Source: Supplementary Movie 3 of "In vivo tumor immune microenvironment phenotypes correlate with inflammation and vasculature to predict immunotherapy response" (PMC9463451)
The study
The authors image skin lesions of living patients (mainly basal cell carcinoma and melanoma) with non-invasive reflectance confocal microscopy, record inflammation, blood vessels and leukocyte trafficking in the tumour microenvironment, and ask how these relate to tissue biology and to response to a topical immune therapy.

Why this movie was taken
It is one of three example movies of vessels and leukocytes filmed in real time in patients. It shows a blood vessel containing leukocytes. No dye or label is used: the greyscale image comes from backscattered light and natural tissue contrast, so brighter means more light reflected, and cell types are not specifically marked. Single field of view; imaging depth is limited to about 0.25 mm. The diagnosis, body site and treatment for this clip are not stated. The probe or patient can move, so the whole image may shift or change focus. The supplement mentions a red arrow, not seen in the first or last frame. Printed clock 0.00 to 12.00 s, 76 frames (about 0.16 s apart). Scale bar 50 µm.

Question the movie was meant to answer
How, if at all, do the leukocytes in this vessel move over these seconds, and where are they relative to the vessel wall?

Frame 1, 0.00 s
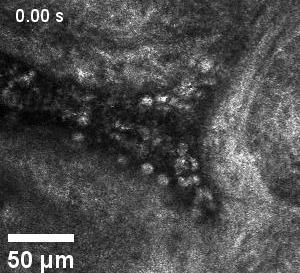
The system is a small blood vessel in the superficial dermis of a living patient's lesion, carrying blood through fibrous stroma. Plasma and the lumen backscatter little, so the vessel appears as a dark channel, about 50 µm across or more. It widens where it meets a bright, fibrous band that is probably collagen-rich dermis, tapers beside that band into a narrow recess (the narrowing), and may continue the other way as a faint dark strip along the band, so this could be a junction of vessels. The width suggests a venule or dilated vessel rather than a capillary, though a single optical section cannot settle this.

Within the lumen, round, grainy bodies about 8–10 µm wide reflect strongly, as expected of leukocytes with their granules and folded nuclei; their subtype cannot be read without a marker. Fainter, irregular material between them may be red cells or out-of-focus cells.

In inflamed venules generally, activated endothelium displays selectins that slow leukocytes into rolling, then chemokines and integrins arrest them before some crawl and cross the wall. The movie tests which of these behaviours, or free flow, occurs here.

At this moment several leukocytes sit at the lower lumen edge, two of them well-defined and neighbouring, while others group near the narrowing and two bright ones lie toward the upper side. This placement fits margination, but one frame cannot distinguish adherent, rolling or passing cells.

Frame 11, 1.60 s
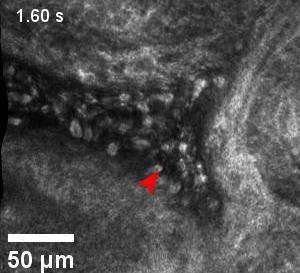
The leukocyte marked by the authors' arrow is probably rolling: it stays against the lower vessel wall while travelling away from the narrowing, about 16 µm between 0.32 and 1.60 s, or roughly 12 µm/s. The collagen band beside it holds still, so the cell itself is moving. Steady, wall-hugging travel at this pace fits selectin bonds that form at the cell's front and break at its rear under shear, although the molecules are not seen here.

Farther along the same wall, two round leukocytes roll in a more broken way. Both hold within about 1 µm from 0.96 to 1.12 s, probably slip about 14–16 µm in the next sample, then hold again to 1.60 s, as cells caught, released and recaptured would do. In the interior most of the pattern is replaced between samples, so blood there moves too fast to track.

Beside the collagen band, on the side away from the recess, a leukocyte in view by 0.80 s moves about 6 µm along the band toward the narrowing, so cells here do not all travel the same way.

One of the well-defined cells noted at the start barely shifts until 0.80 s, then is gone, suggesting slow rolling or transient capture. No leukocyte visibly crosses the wall.

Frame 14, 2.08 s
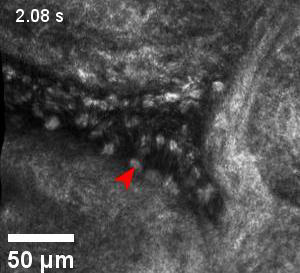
Leukocytes at the lower wall now alternate between quick advance and near-arrest, as expected when short-lived adhesive bonds catch a cell being pushed by flow. The arrowed cell, if it is the same cell throughout, advances about 16 µm away from the narrowing by 1.76 s, then creeps only about 1 µm by 2.08 s. A newly captured neighbour could explain that jump instead, because a fainter body remains near the old position.

A round neighbour further along the wall moves only about 3 µm in 0.48 s (6–7 µm/s), which fits slow rolling. The leukocyte beside the collagen band also rolls slowly rather than adhering: it gains another 3–4 µm along the band (about 7 µm/s), still toward the narrowing and so opposite to the lower-wall cells. It may be following blood that enters from the dark strip along the band. In the interior, a bright pair seems to shift about 10 µm in the last 0.16 s, roughly 65 µm/s, consistent with cells carried by flow. Contact with the wall therefore seems to set the pace, with no visible crossing.

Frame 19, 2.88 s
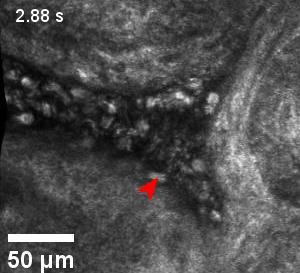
Leukocytes along the lower wall still move in bursts and pauses, which fits rolling with repeated brief captures. One round cell beyond the arrowed one advances about 13 µm away from the narrowing by 2.40 s (roughly 40 µm/s), then barely moves until 2.72 s while dimming. Farther along, another probably travels about 20 µm over the interval in similarly uneven steps.

The arrowed leukocyte holds until 2.24 s, slips about 7 µm in the same direction, then fades, probably by releasing into the flow or leaving the focal plane. The arrow then moves about 24 µm back toward the narrowing, onto a brighter wall-side body. This is probably one of the two leukocytes that were already creeping along the wall behind the arrowed cell, not a reversal, so the arrow cannot be read as one continuous track.

The leukocyte beside the collagen band keeps rolling toward the narrowing, about 4 µm by 2.72 s and a similar distance in the last 0.16 s. A second, dimmer leukocyte comes into view just ahead of it at 2.72 s, so these two may be travelling in file along the band. No wall crossing is visible.

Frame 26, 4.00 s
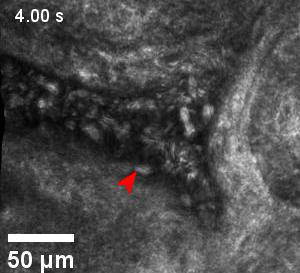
The arrowed leukocyte now gives the clearest example of rolling so far at the lower wall, pausing first and then moving along it. It shifts less than about 1 µm from 2.88 to 3.20 s, then travels roughly 10 µm away from the narrowing by 4.00 s, at about 8–14 µm/s. It stays at the lower lumen edge while the stroma holds still, and each new position follows closely from the last, so this stretch can be read as one cell. Adhesive bonds that hold, then break and re-form under shear would explain the pace. The cell looks elongated along the wall, perhaps flattened by shear, though the arrow hides part of it.

Beside the collagen band, the two leukocytes travelling in file overlap and shift toward the narrowing until about 3.6 s, then hold to 4.00 s, probably through transient adhesion; only one is clear at the end. From the recess side, another cell probably comes the other way along the same band between 3.36 and 3.68 s, then turns into the lumen. Traffic meeting from both sides would fit two streams joining here.

Most interior cells are replaced between frames, as flow would predict, and a bright elongated body, perhaps two leukocytes, appears there only at 4.00 s. No leukocyte visibly crosses the wall.

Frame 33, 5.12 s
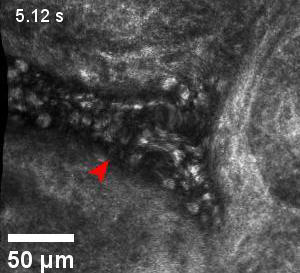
Leukocytes at both walls now show graded adhesion, from near-arrest to fast rolling. The arrowed cell is probably still rolling away from the narrowing, covering about 20 µm between 4.00 and 4.96 s: a quick slip, about 2 µm per sample until 4.48 s, then faster again. It dims along the way, and only a faint body lies ahead of the arrow at 5.12 s, so its last step is uncertain.

A round leukocyte behind it, if one cell throughout, brakes: about 12 µm in the first 0.16 s, then 4, then 2, with almost no movement after 4.80 s. Bond formation outpacing rupture would do this. Farther along, another advances at roughly 50 µm/s. One at the upper edge drifts only about 5 µm from 4.48 s, so slow rolling probably occurs there too.

The leukocyte beside the collagen band holds within about 1 µm until 4.48 s and is gone by 4.80 s, which fits transient capture and release. None visibly crosses the wall.

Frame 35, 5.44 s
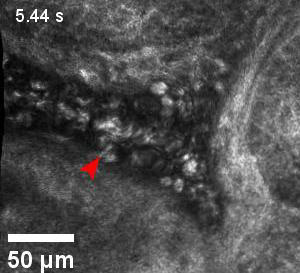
Adhesion at the two walls is now shifting in opposite directions: leukocytes tighten their hold below while one loosens above. At the lower wall, the leukocyte that was braking edges about 2–3 µm away from the narrowing by 5.28 s, then holds to 5.44 s. A second round cell just behind it probably slips about 5 µm and also stops. Such near-arrest suggests bonds that outlast the pull of flow, though integrin-based arrest would need a much longer hold to show. At the upper edge, the slow roller speeds up, covering about 3 µm and then 6 µm per sample (roughly 20, then 40 µm/s), probably as bonds break faster than they form.

The arrowed cell's track is now doubtful. Almost nothing bright lies at the arrow at 5.28 s, and the body there at 5.44 s could be a new arrival, since a bright pair farther back vanishes in the same step. Interior cells are again replaced each sample, and none visibly crosses the wall.

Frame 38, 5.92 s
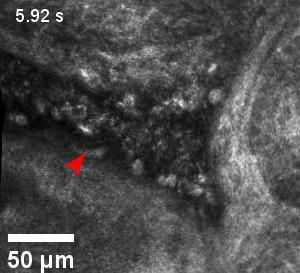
Leukocytes along the lower wall again pause and slip, and the body at the arrow behaves as one roller from 5.44 s on. It holds until 5.60 s, then moves about 4–5 µm per sample away from the narrowing (roughly 25–30 µm/s). It dims and looks drawn out by 5.92 s, so it may be flattening or leaving focus.

The near-arrest behind it proves brief. The two round cells hold to 5.60 s, where a third body seems to join them. By 5.76 s a single cell lies about 18 µm ahead, probably released from the group, and it then slows to about 6–7 µm. The remaining pair creeps about 3 µm. Neighbours under similar flow can therefore differ in pace, as stochastic bond rupture would predict.

The upper-edge roller probably continues unevenly, with a final jump near 15 µm that may be a replacement. Beside the collagen band, a leukocyte on the side away from the recess brakes: it moves about 6 µm along the band toward the narrowing by 5.60 s, then stays within about 1 µm to 5.92 s. This is the movie's clearest change from moving to holding so far, as expected when new adhesive bonds catch a roller. None visibly crosses the wall.

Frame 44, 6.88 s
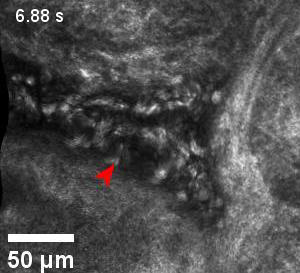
Rolling remains stop-and-go, and the clearest case is the leukocyte that broke away from the wall-side group before 5.92 s. It holds to 6.08 s, slips about 7 µm away from the narrowing, stays within about 1 µm until 6.56 s, then covers another 6 and 3–4 µm. Repeated bond capture and rupture under shear would explain this. It looks enlarged at 6.24 s, possibly from an overlapping cell, and is faint by 6.88 s. The arrow joins it at 6.40 s after jumping about 45 µm back toward the narrowing, so this is another change of target.

The formerly arrowed cell may persist as the dim, elongated body farther along, almost stationary from 6.40 to 6.72 s. The pair behind creeps only about 6 µm overall.

Beside the collagen band, a round leukocyte has now held within 1–2 µm since 5.60 s. This 1.28 s hold strengthens the case for adhesion, though integrin arrest remains unproven. No leukocyte visibly crosses the wall.

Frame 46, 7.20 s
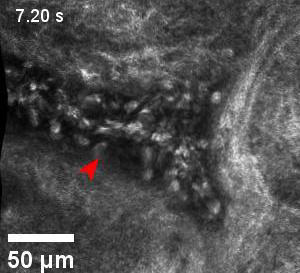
Neighbouring leukocytes at the lower wall now slip at different moments, so local bond rupture probably sets their pace more than a shared pulse of flow. The pair that had been creeping seems to advance about 10 µm per cell away from the narrowing by 7.04 s (roughly 60 µm/s), then both hold within about 1 µm to 7.20 s. The arrowed leukocyte does the reverse, moving only about 2 µm in the first step and then about 12 µm. It stays faint and looks drawn out along the wall, so this last link is less certain. Replacement by similar cells remains possible for all three.

The leukocyte beside the collagen band has moved less than about 1 µm in this interval, extending its hold to 1.6 s while interior cells are replaced at every sample. This is the best candidate for firm adhesion so far.

A round body appears only at 7.20 s in the dark strip that runs along the collagen band beyond the held cell. The changing pattern in that strip suggests blood moves there, so the body is probably a leukocyte in a side arm of this vessel and has not left the blood. No wall crossing is seen.

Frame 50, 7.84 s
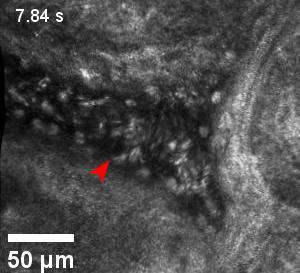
Leukocytes now hold to the wall in several places while blood streams past, so adhesion dominates over free rolling here. Of two round cells nearest the narrowing on the lower wall, one creeps about 4 µm and the other about 3 µm in 0.64 s (4–6 µm/s). Further along, others shift only about 2–3 µm, while interior cells are replaced at every sample. Bonds at these contacts are probably outlasting the pull of flow.

A body roughly 14 by 24 µm appears just inside the creeping cells at 7.36 s, holds to 7.52 s, then breaks into smaller shapes. It is probably two or more overlapping leukocytes, perhaps briefly held against the wall-bound ones, though a passing clump would look similar.

The previously arrowed cell is lost by 7.36 s; the arrow later moves back toward the narrowing, probably to a new target.

Beside the collagen band, the adherent leukocyte reaches a 2.24 s hold, and a second round cell stays within about 2 µm from 7.36 s, probably newly captured. No leukocyte visibly crosses the wall.

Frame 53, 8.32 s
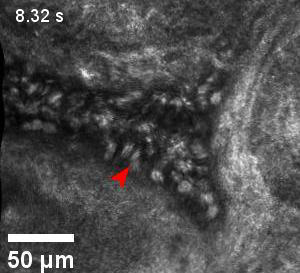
Leukocytes along the lower wall mostly hold until 8.16 s, then several advance in the same sample, so a brief rise in shear may now be adding to random bond rupture. Two neighbouring cells, one of them first seen at 8.00 s, move no more than about 1–2 µm per sample, then both shift about 4–5 µm away from the narrowing. A cell closer to the narrowing stays within about 2 µm before a probable 13 µm slip, although replacement could explain that step. This tempers my view that neighbours always release independently. The arrow drifts the opposite way, changing targets rather than following a reversing cell.

In the recess at the narrowing, a round cell first seen at 8.00 s stays within 1–2 µm, probably newly captured. Beside the collagen band, the firmest cell reaches a 2.72 s hold, while its companion fades by 8.32 s, suggesting release or loss of focus. None visibly crosses the wall.

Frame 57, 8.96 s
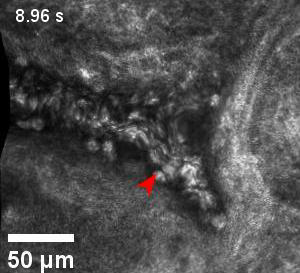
Leukocytes on the same stretch of lower wall now separate into holders and slippers, so local adhesion again seems to matter as much as any shared change in flow. The clearest holder is a round cell on the narrowing side of the group, which stays within about 2 µm for the whole 0.64 s. The arrow moves onto it, so the arrow's shift is a change of target.

Ahead of it, two leukocytes also creep only 1–2 µm until 8.80 s, then probably slip together about 12–14 µm away from the narrowing (roughly 80 µm/s), although one may have held while its neighbour was released and another cell arrived. A third disappears, leaving a dark, cell-poor pocket at the wall. Drawn-out bodies curve along the pocket's inner side, fitting fast passing cells, which may have helped dislodge the slippers. The neighbour that stayed put weakens my idea of a shear rise along the whole wall.

Beside the collagen band, the firmest cell begins to give way: it moves about 2 µm toward the narrowing, mostly after 8.64 s. From the opposite side, a round cell moves about 5 µm along the band away from the recess between 8.64 and 8.80 s, then is gone. None visibly crosses the wall.

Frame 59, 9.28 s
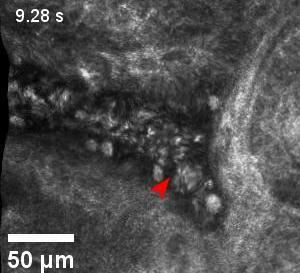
Leukocytes on the lower wall are mostly holding again, so the slip just before 8.96 s was a brief release followed by recapture. The two cells that probably slipped together now stay within about 1–2 µm for 0.32 s, as expected if new adhesive bonds caught both. The leukocyte at the arrow also shifts no more than about 2 µm, although it looks drawn out at 9.12 s, perhaps from an overlapping passing cell. The arrow then moves on toward a large grainy body, probably several overlapping leukocytes.

Passing cells occupy the dark pocket by 9.12 s, so it was probably a momentary gap in the cell stream.

In the recess at the narrowing, two small bright bodies replace the round cell at 9.12 s, then both are gone. A round leukocyte, about 11 µm wide, now sits some 13 µm nearer the main lumen, either released from the recess or newly arrived.

Beside the collagen band, the long-held leukocyte is no longer holding: it gains nearly 2 µm toward the narrowing in 0.32 s (about 5 µm/s). In mouse venules neutrophils crawl at about 10 µm per minute (PMC4007766), roughly thirty times slower, so slow rolling fits better than crawling. None visibly crosses the wall.

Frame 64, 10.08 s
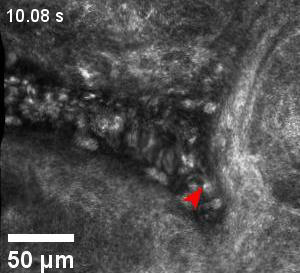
Leukocyte adhesion is now strongest on the lower wall. The cell on the narrowing side of the group stays within about 1–2 µm for nearly all 0.8 s, while interior cells are replaced each sample. A second cell seems to join just behind it at 9.60 s, giving a drawn-out body by 10.08 s. Further along, a pair holds until 9.60 s, then probably slips and closes up into one elongated shape that creeps only slightly. Brief bond failure and recapture would explain this.

Beside the collagen band, the slow roller gains another 4 µm or so toward the narrowing, mostly after 9.60 s, while the stroma holds still. At about 5 µm/s it moves in the range reported for slow rolling on inflamed mouse venules, about 7 µm/s (PMC3919751). The round leukocyte near the recess does the opposite: it holds to 9.60 s, then is gone, and a smaller bright body about 11 µm farther out along the band may be the same cell released.

The large grainy body breaks into smaller cells, supporting overlap, and the arrow switches to a body nearer the narrowing. Round bodies flicker in the side arm along the band, so leukocytes probably enter from there; none visibly crosses the wall.

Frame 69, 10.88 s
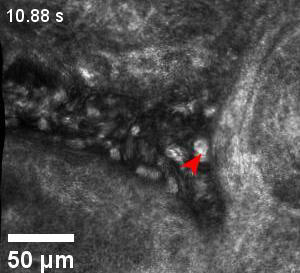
Leukocytes that were holding along the lower wall probably slip together in the last 0.16 s, which again favours a brief, shared rise in shear over purely independent bond rupture. The closely paired cells move only about 1–2 µm until 10.72 s, then advance about 6 µm away from the narrowing. The round cells behind and ahead of them slip about 6 and 4–5 µm in the same sample, and a dimmer one farther along seems to shift about 5 µm, while the stroma holds still. One such step cannot prove a flow pulse.

The arrowed leukocyte, first clear at 10.40 s beside the collagen band just above the recess, moves about 5 µm along the band away from the recess by 10.72 s, then probably jumps 13 µm the same way, unless another cell replaces it.

The slow roller on the same band creeps 2–3 µm toward the narrowing (about 3 µm/s), so the two approach each other head-on. Rollers follow the local flow, so the simplest reading is that blood enters both from the recess and from the side arm along the band and joins here before leaving by the main channel. The slow pace near the meeting point would fit low shear there, though flow itself is not measured. No leukocyte visibly crosses the wall.

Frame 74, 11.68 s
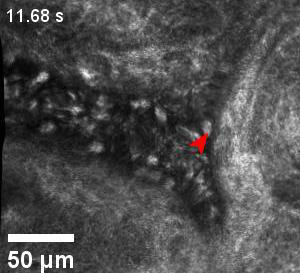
Two wall-bound leukocytes coming from opposite directions meet beside the collagen band. The arrowed cell shifts about 3–4 µm along the band away from the recess by 11.20 s, becoming tapered, while the slow roller ahead of it moves 2–3 µm toward it. At 11.36 s a thin body about 25 µm long lines the wall there, and by 11.68 s only one short, rounded body remains. The two cells probably overlapped before one was released, though one cell briefly stretched by shear on adhesive tethers could look similar. Such a head-on meeting fits two streams joining at this wall.

At the lower wall, the round leukocyte ahead of the pair holds until 11.04 s, slips about 4 and then 7 µm away from the narrowing, then slows almost to rest. The pair and the cell behind it stay within 2–3 µm, although they dim. An upper-edge leukocyte also holds until 11.36 s, then probably jumps 13 µm. These staggered releases weaken my shared flow-pulse idea and favour local bond rupture. None visibly crosses the wall.

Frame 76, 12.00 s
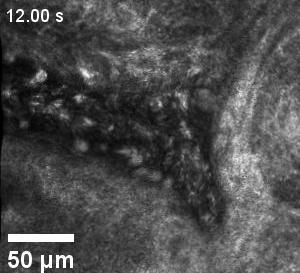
Two leukocytes on the lower wall slip together and are then slowed or recaptured, so rolling stays stop-and-go to the end. Both advance about 10–11 µm away from the narrowing by 11.84 s (roughly 65 µm/s). The leading one then holds within 1–2 µm, while the other moves about 4 µm and looks drawn out, perhaps with a passing cell. The dim pair behind stays put. At 11.84 s curved streaks again border a dark pocket, as at 8.96 s, so fast local flow may help dislodge cells, though local bond rupture or replacement remains possible.

The short body beside the collagen band has gone. A faint, larger round body farther along the band could be that cell out of focus, or another. A bright cluster near the recess appears for one sample, probably passing leukocytes.

Overall, the movie supports margination, rolling and short captures over fast blood flow. Firm arrest remains unproven, and no leukocyte visibly crosses the wall.

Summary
A small superficial vessel, probably a venule, carries blood through fibrous dermis while leukocytes interact with its wall. In postcapillary venules generally, selectin bonds slow leukocytes into rolling and integrins can then arrest them. No molecules are seen here, but the movement fits the early steps. Leukocytes already lay at the lumen edge at 0.00 s. Along the lower wall they moved away from the narrowing in pauses and slips, from near-rest to roughly 80 µm/s. The arrowed cell at 2.88–4.00 s paused, then rolled about 10 µm. Most interior cells were replaced at every 0.16 s sample, so they flowed too fast to follow. Captures were mostly brief: cells grouped and released at 5.60–5.76 s, probably slipped by 8.96 s, held at 9.28 s and slipped again at 11.84 s. The clearest single track lay beside the collagen band: a leukocyte braked by 5.60 s, moved only about 3 µm to 8.5 s, then rolled about 15 µm toward the narrowing by 11.5 s. There it met a leukocyte coming the other way, from the recess. The lumen seems to join a side arm along this band, so two streams probably merge here.

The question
The movie answers this partly. Leukocytes near the lower wall, and some at the upper edge and beside the collagen band, move discontinuously along the lumen margin, as expected of rolling with transient adhesion, while interior cells stream past. They look as if they inch along, but they are too fast for crawling as usually measured: neutrophils crawl at about 10 µm per minute in inflamed mouse venules (PMC4007766). Even the near-hold averaged about 1 µm per second, and the later creep about 5 µm/s, close to slow rolling on inflamed mouse venules, about 7 µm/s (PMC3919751). Firm arrest is not established, because the best-held cell later moved and 12 s is short. No leukocyte visibly crosses the wall, but a single optical section over seconds could miss this. Many links between samples are uncertain because unlabelled cells look alike, the arrow changes targets and cells leave focus. Leukocyte subtype remains unknown.

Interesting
First, leukocytes came along the collagen band from both sides (down from the side arm at 0.80–4.5 and 5.4–11.5 s, up from the recess at 10.40–11.5 s). Rollers follow flow, so this suggests a confluence, and the longest hold may lie near its stagnation point, where shear is low. Confidence in the opposite directions is high, but in the cause of the hold only moderate to low. Faster imaging at several depths could map the branches and flow.

Second, neighbours sometimes slipped together (1.28, 8.32, 10.88 and 11.84 s), and curved streaks bordered a dark pocket at 8.96 and 11.84 s. Local shear bursts might break bonds, but staggered slips elsewhere favour random rupture. Confidence is low. Recording the pulse alongside faster imaging would test whether slips follow flow.

Third, leukocytes repeatedly gathered at the lower wall (5.60, 7.36 and 9.60 s). Wall-bound cells might capture others, or one endothelial patch might be stickier. Confidence in the grouping is moderate, but in capture low. Longer recordings could test whether arrivals depend on cells already bound, and matched biopsies could be stained for E- and P-selectin and ICAM-1.

